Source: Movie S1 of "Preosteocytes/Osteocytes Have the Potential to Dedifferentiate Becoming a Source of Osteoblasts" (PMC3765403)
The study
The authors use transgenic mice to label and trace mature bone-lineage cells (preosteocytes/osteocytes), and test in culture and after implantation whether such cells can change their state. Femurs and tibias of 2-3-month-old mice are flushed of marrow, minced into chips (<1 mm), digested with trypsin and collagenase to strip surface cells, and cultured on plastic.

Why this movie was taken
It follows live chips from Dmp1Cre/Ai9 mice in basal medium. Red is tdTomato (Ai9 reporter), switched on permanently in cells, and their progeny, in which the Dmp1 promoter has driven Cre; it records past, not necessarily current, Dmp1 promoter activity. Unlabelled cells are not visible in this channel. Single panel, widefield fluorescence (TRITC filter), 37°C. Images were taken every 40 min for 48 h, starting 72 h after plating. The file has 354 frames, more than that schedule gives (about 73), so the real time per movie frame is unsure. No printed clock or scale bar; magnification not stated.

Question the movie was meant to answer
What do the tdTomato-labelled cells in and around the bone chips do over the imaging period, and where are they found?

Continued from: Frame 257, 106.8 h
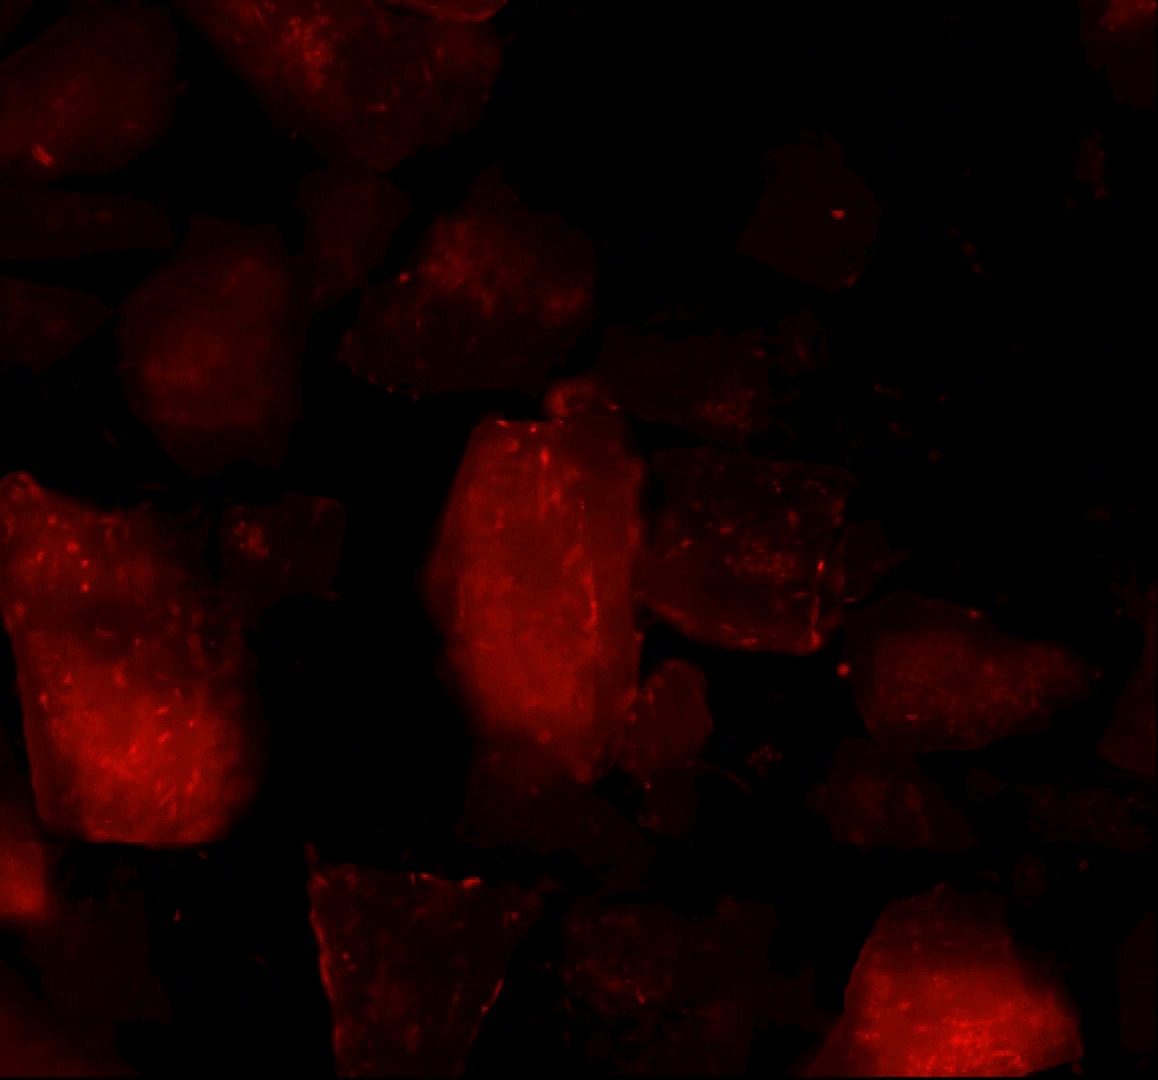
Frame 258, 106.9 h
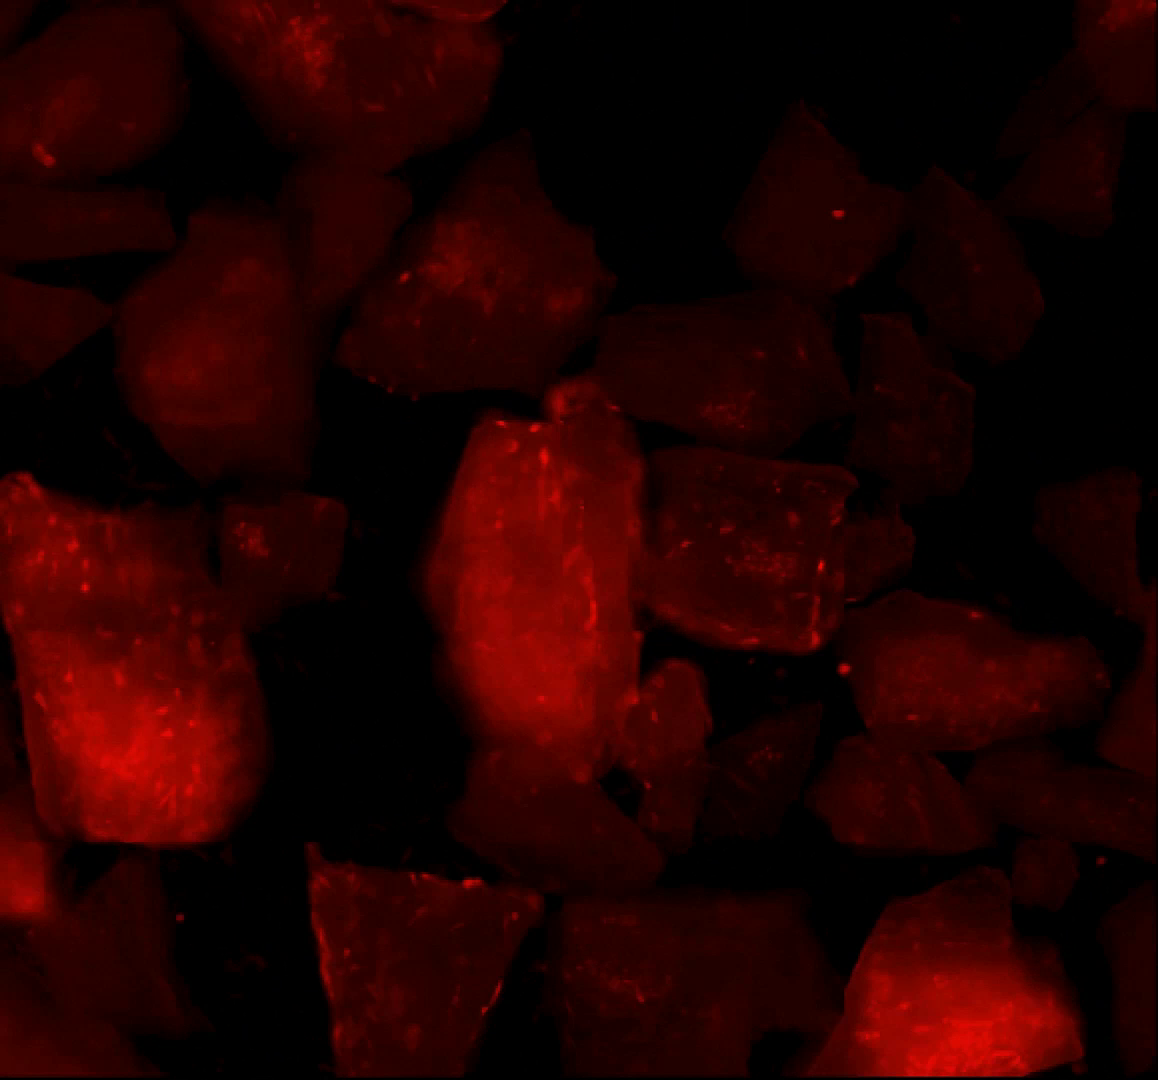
Most labelled cells stay in place over this short step, but the brighter view sorts those on bone from those on plastic. All the chips brighten together, so illumination or exposure has changed, not tdTomato production. Faint fragments now surround the cluster below the squarish chip and several bodies in the sparse area. The curved process I noted between chips also falls within or along one such fragment, so that possible sign of spreading on plastic is withdrawn.

Many others pass the test. More than twenty bodies lie in patches with no visible bone, above and beside the large chip, around the wedge-shaped chip and beyond the central chip, and over half are clearly elongated, as attached, crawling cells would be. This strongly supports labelled cells on plastic. The earlier bright views at 72 h showed these gaps nearly empty, although the recent focus shift favours seeing them now. The cell at the small puncta-rich chip's lower corner projects past the bone edge.

The round body near the squarish chip's lower corner sits on the neighbouring chip's rim, where it is probably a rounded, still attached cell. On the large chip, spindles lose contrast against the brighter matrix, so their apparent thinning is not cell loss.

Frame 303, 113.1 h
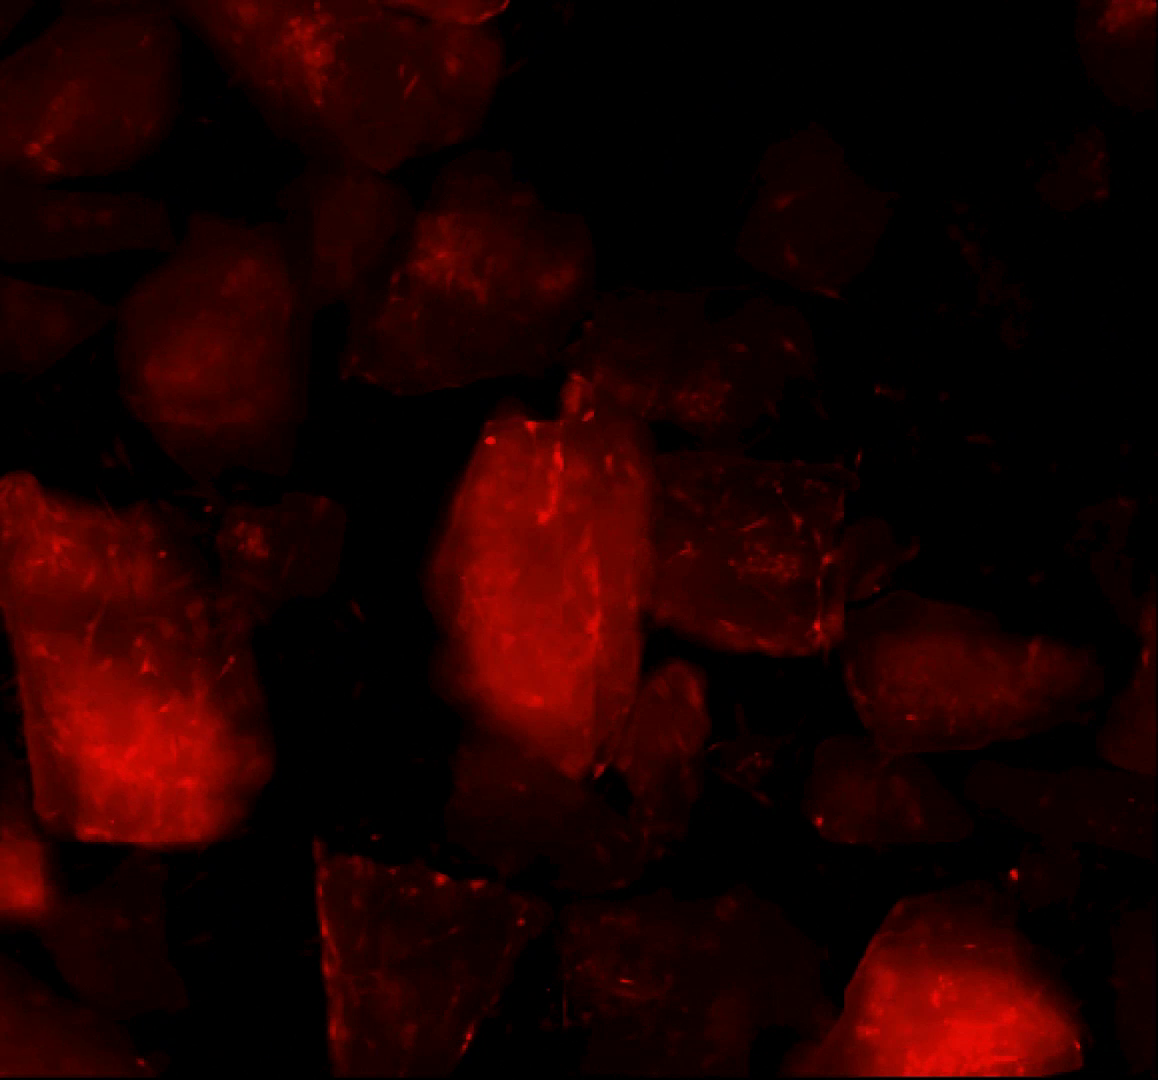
A labelled cell is now seen to leave a bone chip. The cell projecting from the small puncta-rich chip's lower corner stretches outward, loses visible contact with the bone at about 109.4 h and is a free spindle in the gap by 110 h. It moves outward until about 111.6 h, then turns back towards the chip while shortening and tilting. The 106.9 h view showed no bone in that gap, so the cell is crawling on plastic, probably pulling itself off by adhesions at its leading end. Whether it began in a lacuna or on the surface is unseen.

It is not alone: almost thirty labelled bodies occupy bone-free patches by 113.1 h, about half as many again as just after 106.9 h. Migration off bone, division or better focus could each contribute.

On the large chip, compact cells give way to longer and branched ones, consistent with actin-driven protrusions. The round cell near the squarish chip's lower corner stays round until about 109.2 h, is met by a cell crawling along the rim, and both flatten by 109.7 h, so rounding there was reversible and no split is seen. The soft loop at the central chip's notch narrows into an upright strand. Clustered puncta in the small chip stay fixed.

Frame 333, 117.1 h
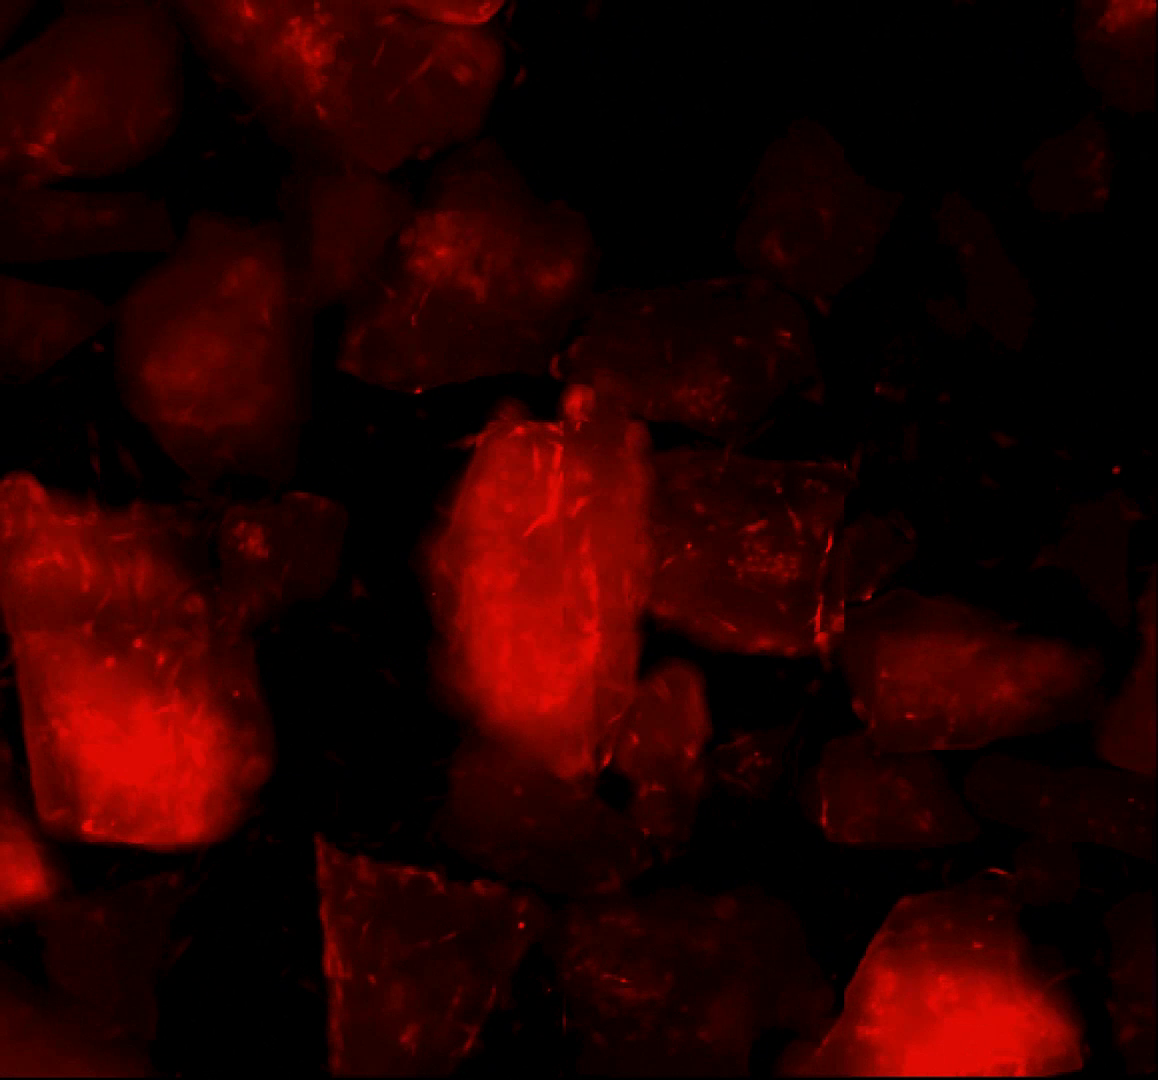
Labelled cells on plastic are becoming more numerous and are visibly crawling. About forty bodies now lie in bone-free patches, against almost thirty at 113.1 h; brighter images may reveal a few, but the rise remains after allowing for that. Many keep their identity for hours while shifting by up to several body lengths. The cell that left the small puncta-rich chip stays close to where it was but spreads into a three-cornered shape by about 116-117 h, which shows that it is attached and extending protrusions.

Cells on bone switch between compact and stretched forms, each on its own schedule. On the large chip, branched cells shorten into scattered rounded bodies, while along the squarish chip's cut edge cells stretch into long, nearly parallel lines. Such opposite changes point to individual adhesion and actomyosin cycles, not a culture-wide stress response.

Near the central chip's upper end, a short bright file lengthens downward and sends out a slanting process; it is separate from the hooked canal-like line, which holds its course. Slender processes emerge at the chip's upper corner and reach past the bone by 116.5-117.1 h. The soft strand at the notch balls into a knob. Clustered puncta stay fixed.

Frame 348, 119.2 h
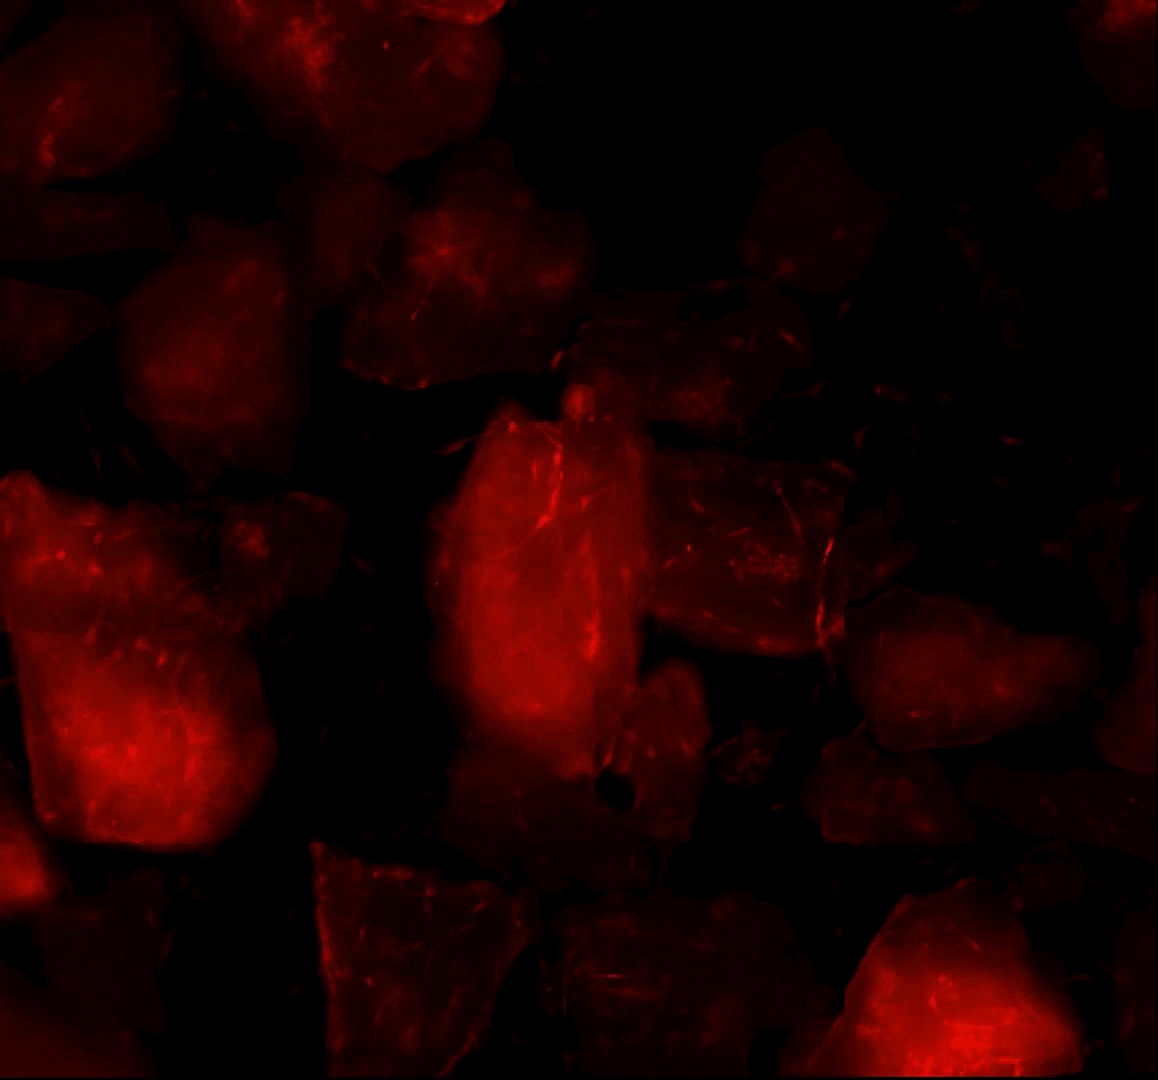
Labelled cells on the large chip are spreading again after their recent rounding, supporting a reversible adhesion and actomyosin cycle over death or division. Compact bodies in its darker band become a row of slanted spindles by about 118.2 h. A round body nearby first holds its shape, then flattens and draws out into faint strands within roughly an hour.

The cell that left the small puncta-rich chip is migrating on plastic: its three-cornered form narrows to a spindle and it travels about one body length alongside the chip's flank in two hours. Other bodies in the gaps persist; somewhat fewer are detected at 119.2 h, but the whole field has dimmed, so they have not necessarily gone.

On the squarish chip, an interior spindle lengthens into a thin line, while the parallel cells on the cut edge shift into a more end-to-end file. Near the central chip's upper end, the bright file extends its slanting process, probably by further cell stretching, while the hooked canal-like line keeps its place. At that chip's upper corner, the outgrowing process now looks like a short spindle just beyond the bone, perhaps a cell pulling free, though a thin dim tether could remain.

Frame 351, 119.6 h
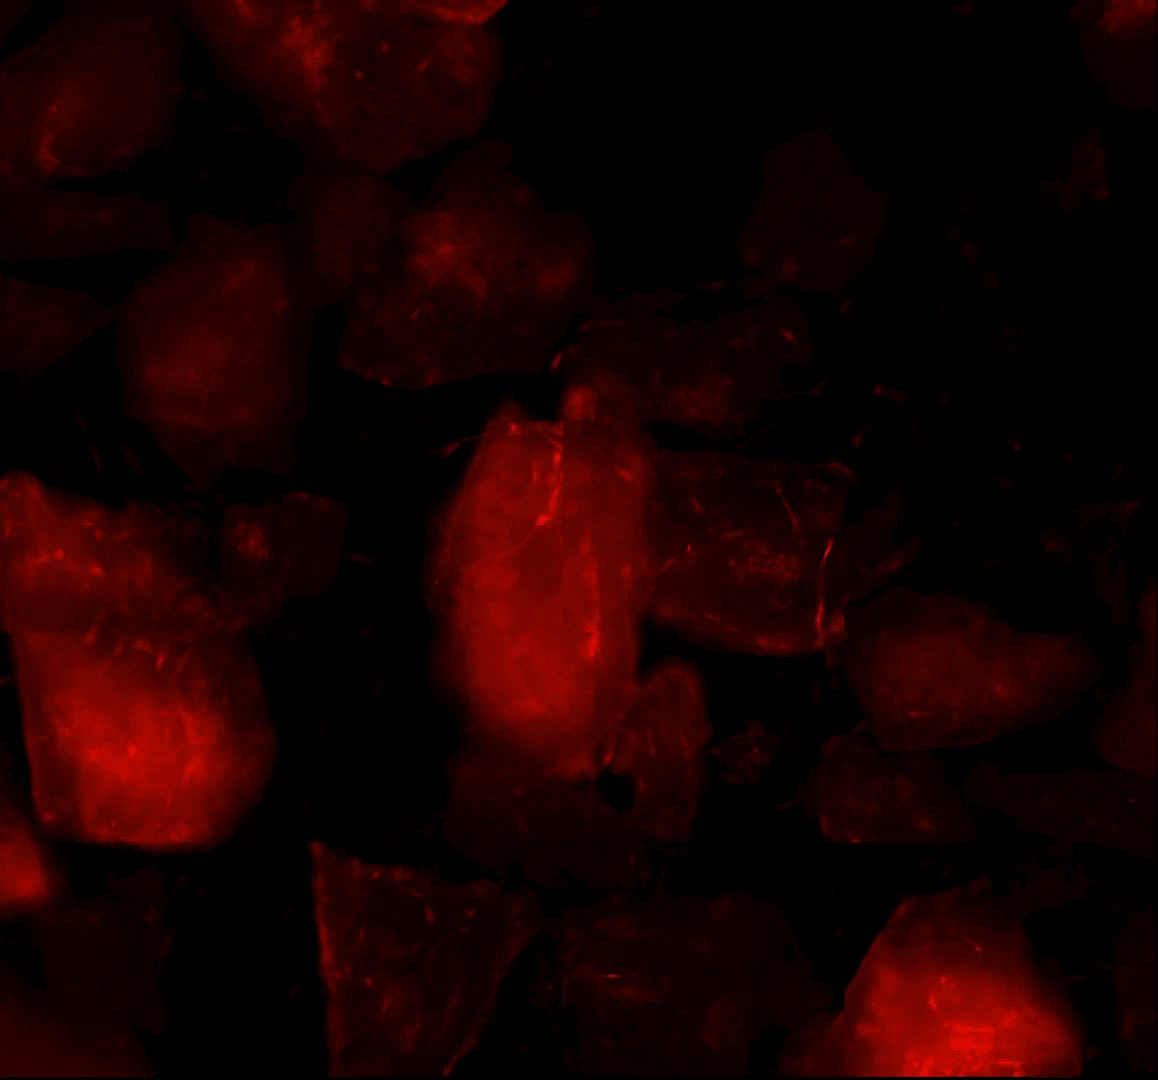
The labelled cells make only small shape adjustments over this short interval. At the central chip's upper corner, a thin process visibly joins the outlying spindle to the bone edge. My suggestion that this cell was pulling free was therefore premature: it is probably a cell reaching out from an anchored base, or one trailing a rear process that has not yet released.

The cell that left the small puncta-rich chip is slimmer and lies crosswise beside that chip's flank, its inner end now close to the bone. It has thus turned back towards the chip it left, so leaving bone does not commit a cell to moving away.

In the file near the central chip's upper end, the slanting process thins while a compact bright body remains at its upper end, consistent with partial retraction of the recent extension. On the squarish chip's cut edge, the cells stay stretched in long lines. Slanted spindles on the large chip and clustered interior puncta largely keep their places, and no cell visibly divides. Fewer bodies are detected on plastic, but the field is dim, so this does not show that they left.

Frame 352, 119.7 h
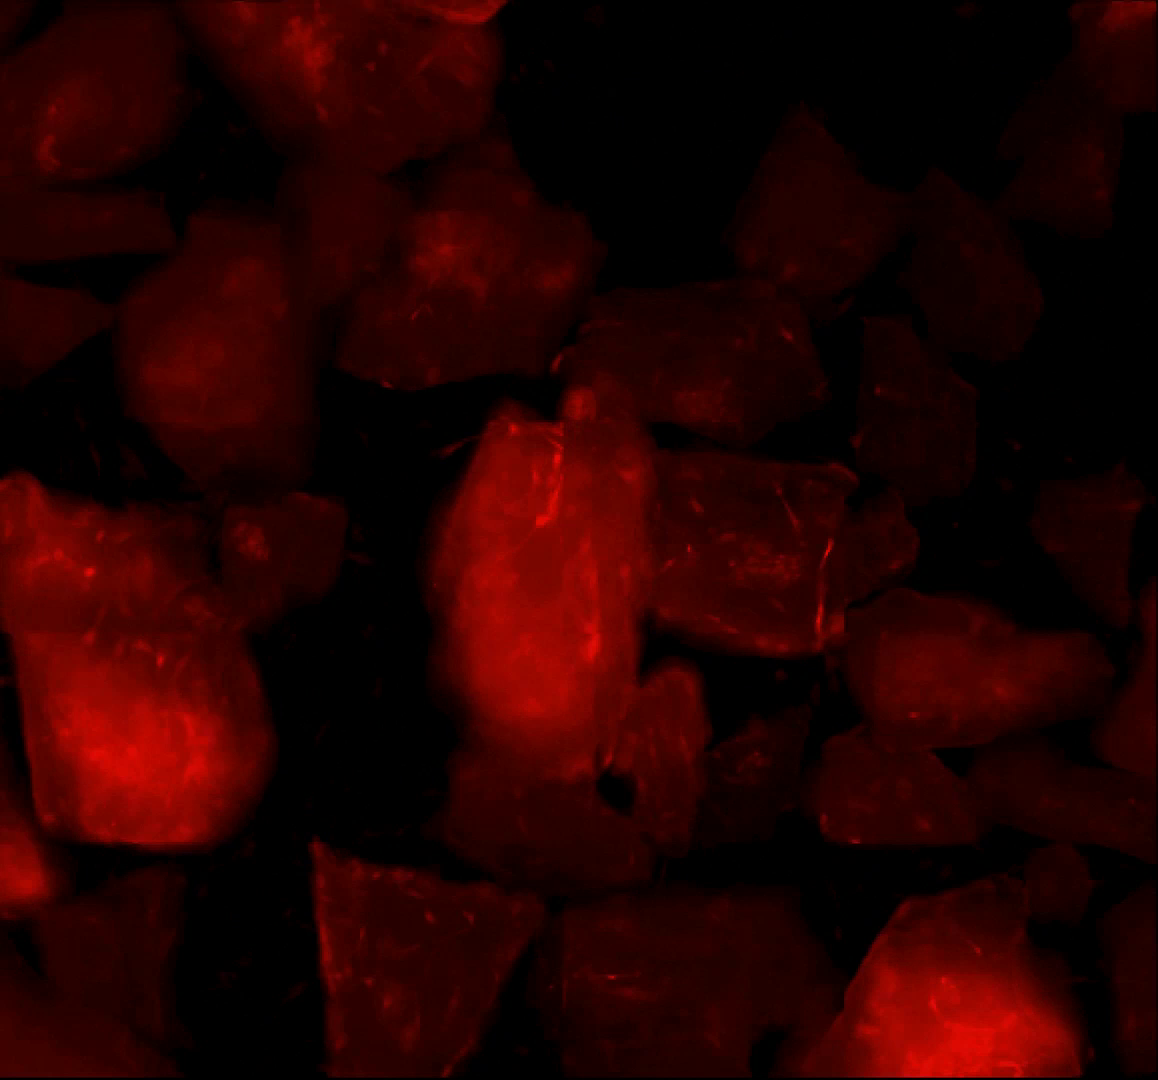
The labelled cells barely move over this short step, but the view tests again which of them still have bone beneath them. Every chip brightens together, as in earlier steps, so illumination or exposure has changed, not tdTomato production. In the sparse area, a file of seemingly free bodies again proves to lie within a faint fragment, as does the cluster below the squarish chip, so these are probably bone-surface cells.

A large group passes the test. Some 35 to 45 bodies lie in patches with no visible bone, in gaps around the large chip, the wedge-shaped chip and the central chip, where bright views at about 72 h showed two at most. The cell that left the small puncta-rich chip is among the labelled cells on plastic, its inner end touching that chip's edge, and the tethered spindle at the central chip's upper corner reaches over the same surface. This makes it very likely that many Dmp1-lineage cells are now on plastic, although most departures were not followed, and thin unlabelled material could still support some cells.

The squarish chip's stretched edge cells and most clustered puncta keep their places.

